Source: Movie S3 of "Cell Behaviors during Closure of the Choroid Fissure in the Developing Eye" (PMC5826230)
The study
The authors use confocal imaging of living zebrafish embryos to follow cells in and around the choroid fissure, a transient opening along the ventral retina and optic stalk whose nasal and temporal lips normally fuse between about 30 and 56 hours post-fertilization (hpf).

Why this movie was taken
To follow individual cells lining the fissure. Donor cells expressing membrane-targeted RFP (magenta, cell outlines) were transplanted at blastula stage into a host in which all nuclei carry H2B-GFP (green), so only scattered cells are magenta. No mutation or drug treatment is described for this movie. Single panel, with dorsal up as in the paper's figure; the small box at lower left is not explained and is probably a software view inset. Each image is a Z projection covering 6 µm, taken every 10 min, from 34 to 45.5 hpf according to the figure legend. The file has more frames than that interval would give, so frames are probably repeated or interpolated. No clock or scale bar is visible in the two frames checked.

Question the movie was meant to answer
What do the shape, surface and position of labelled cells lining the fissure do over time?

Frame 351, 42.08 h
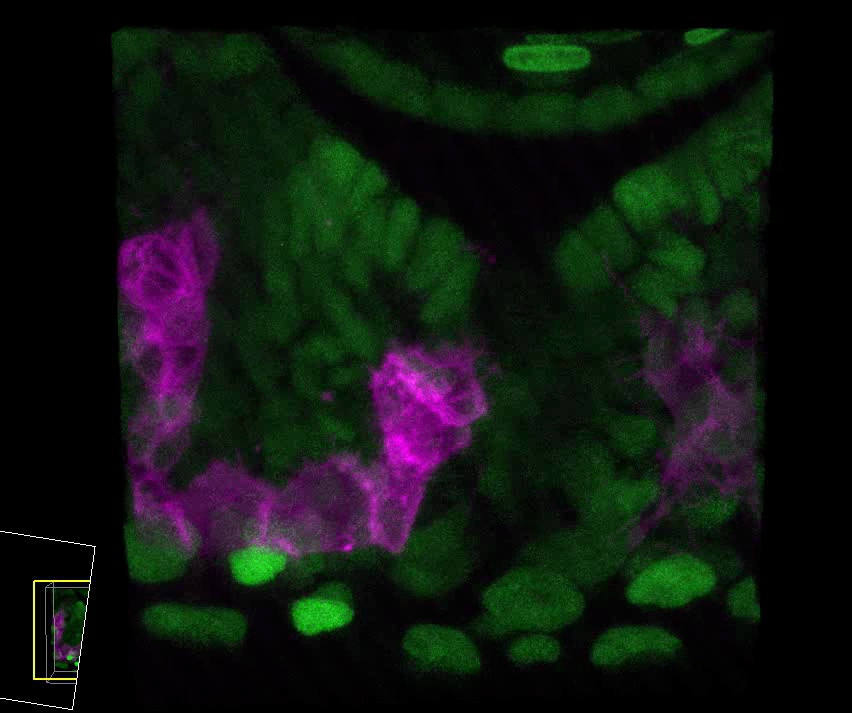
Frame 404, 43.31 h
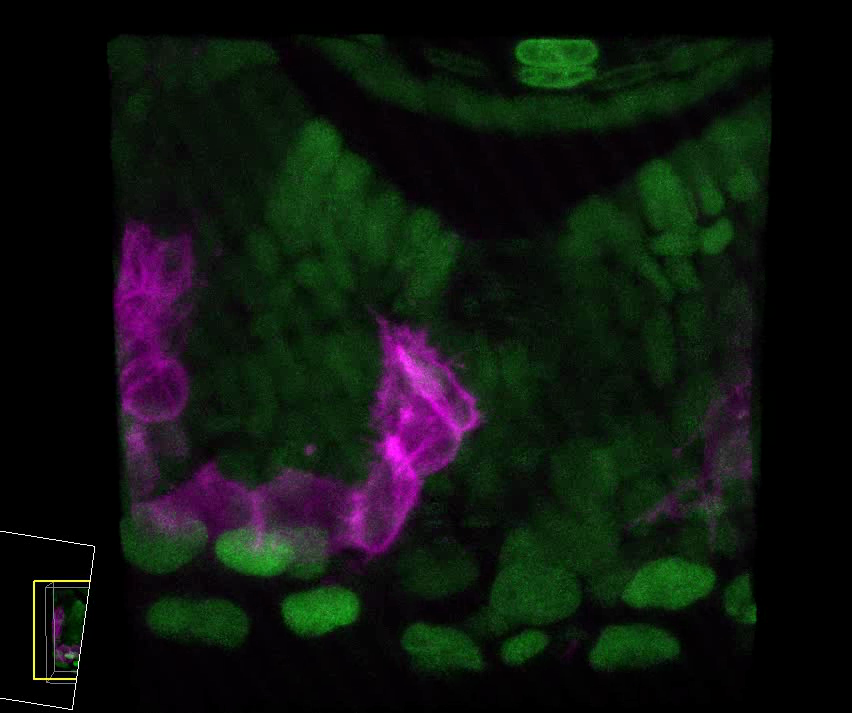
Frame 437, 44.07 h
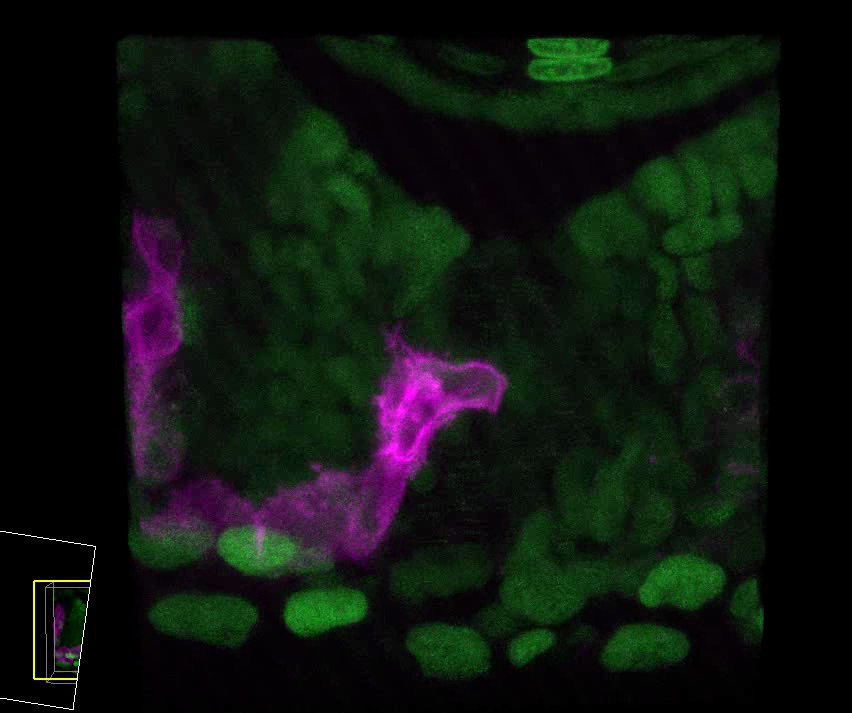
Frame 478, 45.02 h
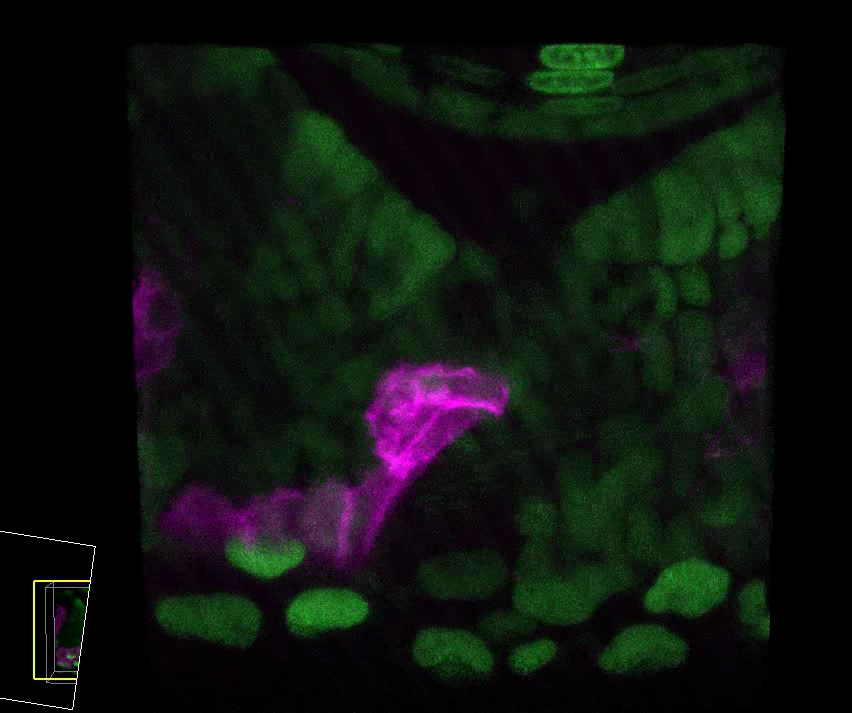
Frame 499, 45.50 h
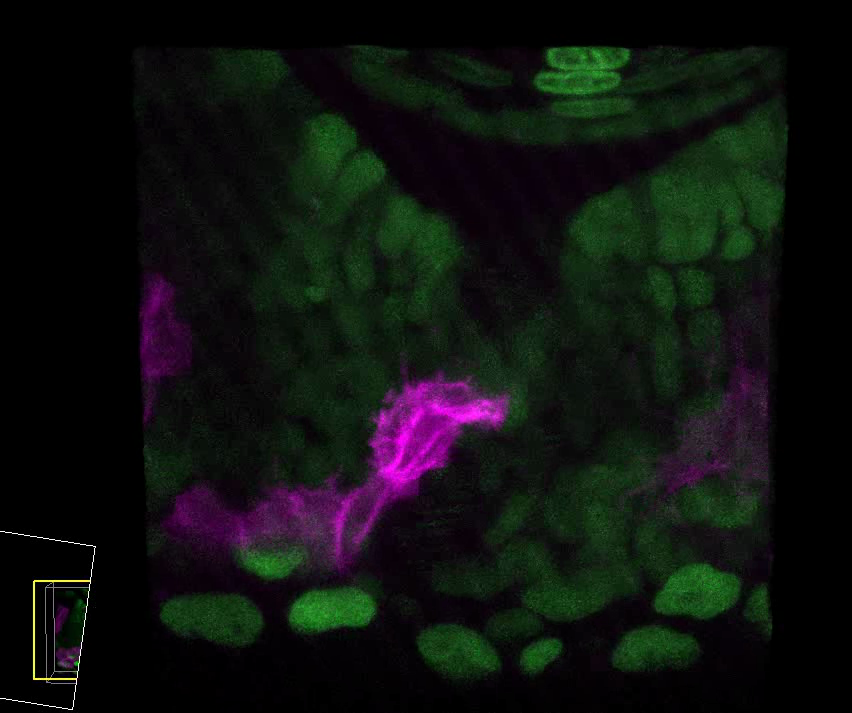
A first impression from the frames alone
Two vessel-like spaces become apparent as the arm forms between them, so lumen opening may sculpt the bridge. Seen: at 43.31 h the cleft is filled with dim nuclear haze. By 44.07-44.51 h a dark rounded space lies between arm and lens and another below the arm, with horizontal H2B-GFP streaks in the lower one. The arm narrows with concave flanks and its reach barely changes. Established: zebrafish blood cells are nucleated, and fast cells produce scan-line streaks; hyaloid vessels pass through the fissure. Inference: beyond active pioneer crawling, inflation or onset of flow in two vessels could press a lip cell into a thin septum. Neither endothelium nor basement membrane is labelled.

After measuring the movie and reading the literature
Eye-slit cell bridges beside already flowing vessels
As the slit in the bottom of one fish eye closes, a cell reaches across it between two dark, vessel-like spaces; signs of fast movement appear in both before the cell thins, and such bridging between two eye vessels has already been published.

The eye's ventral slit closes around the vessels that pass through it. The first reader saw a donor cell bridge the slit while two vessel-like spaces appeared beside it, and suggested that their opening presses the cell thin. Two tests that this needs, labelled vessels and stopped flow, cannot be run on this movie; the one that can, timing, went against it.

The movie plays twice, so the stated 43.3-45.0 h is really about 40.8-44.5 h.

Both spaces are real. Before clear thinning (34-40 h), scan-direction streaks exceed orthogonal ones in 24 of 30 sampled frames ventrally and 18 of 30 on the lens side (4 and 0 reversed, the rest ties). Four controls matched for darkness show no direction. The likely source is fast blood nuclei, the explanation the authors give for spots in Movie S6. Endothelium is unlabelled, so vessel identity is inferred.

The arm thins later, mainly at 40-41.5 h, with a forward step of its tip. First onset of flow therefore cannot be its trigger. Some results lean the other way. The ventral space widens just as the arm thins, and streaks become about twice as frequent. Their levels correlate (-0.68), but step-to-step changes do not significantly. With one arm and 10-minute sampling, widening may be cause, consequence or coincidence, and bleaching exaggerates it.

Two of four other movies agree that the spaces come first. In S2 a tube runs through the slit at the first frame, and the lips later meet above it. In S4 the ventral space is visibly streaky at the first frame, though counts there are unreliable, and lens-side streaks increase around the fissure cell's division. S6 shows only the displaced vessel, and S5 does not resolve the point.

The source paper reports vessel displacement by closure; Figure 1H removes the nuclear channel that would show these spaces in S3. Eckert and colleagues (PMC7215994) published the arrangement with labelled endothelium: pioneer cells extend over the hyaloid vein, join, and separate it from the artery, perhaps using it as a scaffold. Cited cloche mutants fuse without these vessels, which argues against need for fusion but not against an effect on arm shape.

The spaces are confirmed, first opening at arm formation is not, and sculpting is unsupported. What remains is an untested coincidence between ventral widening and thinning of one cell's arm. Imaging vessels and mosaic lip membranes with and without heartbeat would decide it.

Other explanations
1. First lumen opening or onset of flow forms the septum (about 5%). For: ventral widening and thinning coincide at 40-41.5 h. Against: earlier streaks in both spaces (24/30, 18/30 frames). Fusion in cloche mutants, as cited by the opened papers, argues vessels are not essential for fusion, but does not test arm shape.
2. Gradual widening or increased flow in an already open vessel helps shape or guide the arm, alongside crawling (about 30% as a contributor; overlaps the main reading). For: level correlation -0.68, later streak increase. Against: step-to-step correlation is not significant; lens-side space does not widen steadily; the tip advances about 32 px net as the arm thins.
3. The reverse: arm extension and margin withdrawal enlarge the ventral space (about 40% as a contributor). For: same coincidence, and paper's statement that closure displaces the vessel. Against: order at 10 min sampling is unresolved.
4. Bleaching, plane shift or slab choice exaggerates apparent opening (about 30% as a contributor). For: retina dims 41%, rendered left edge drifts about 48 px. Against: does not predict oriented streaks confined to these spaces.
5. Compression or scanner noise creates the streaks (under 5%). Against: matched controls null; visible stronger streaks in S4.

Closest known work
PMC7215994 (Eckert 2020; opened), nearest: 'Pioneer Cells Initiate Optic Fissure Fusion between Two Hyaloid Vessels'. Same: cells extend over a tube containing fast cells, identified as hyaloid vein with fli1a:eGFP; bridging separates vein from artery; the vein segment is moved below the cup; vein lumen lies ventral to the pioneer cells. It proposes the vessel as scaffold. Left as new: only an untested coincidence of ventral widening with thinning of one arm.
PMC7311462 (opened): vessels and mmp2 in fusion, a different mechanism.
PMC4406013 (opened): superficial eye vessels form correctly without flow; fissure cells not tested.
PMC5405983 (opened): normal ocular vessel formation.
James 2016, Weiss 2012 and Dhakal 2015 were seen only as cited in these papers.

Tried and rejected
Fixed image boxes and boxes tied to the arm tip caught nuclear and volume edges; replaced by drift-corrected dark-pixel boxes. The first retina and void controls had few comparable dark pixels, making their nulls weak; four intensity-matched controls were added and are null. Streak angle scan: strongest positive skew near 3-9 degrees, absent at orthogonal angles. S4 counts are unreliable because membranes raise the control: at frame 1 ventral H is 944 and control 924, lens-side 777; the S4 claim rests on the picture. S4 lens-side hits rise from 711 to 3346 over frames 7-10, around the labelled cell's division (frame 9); this is a flow increase that could favour the reader's idea, although the cell was already elongated at frame 1. The sampler kept 57 of about 70 time points.

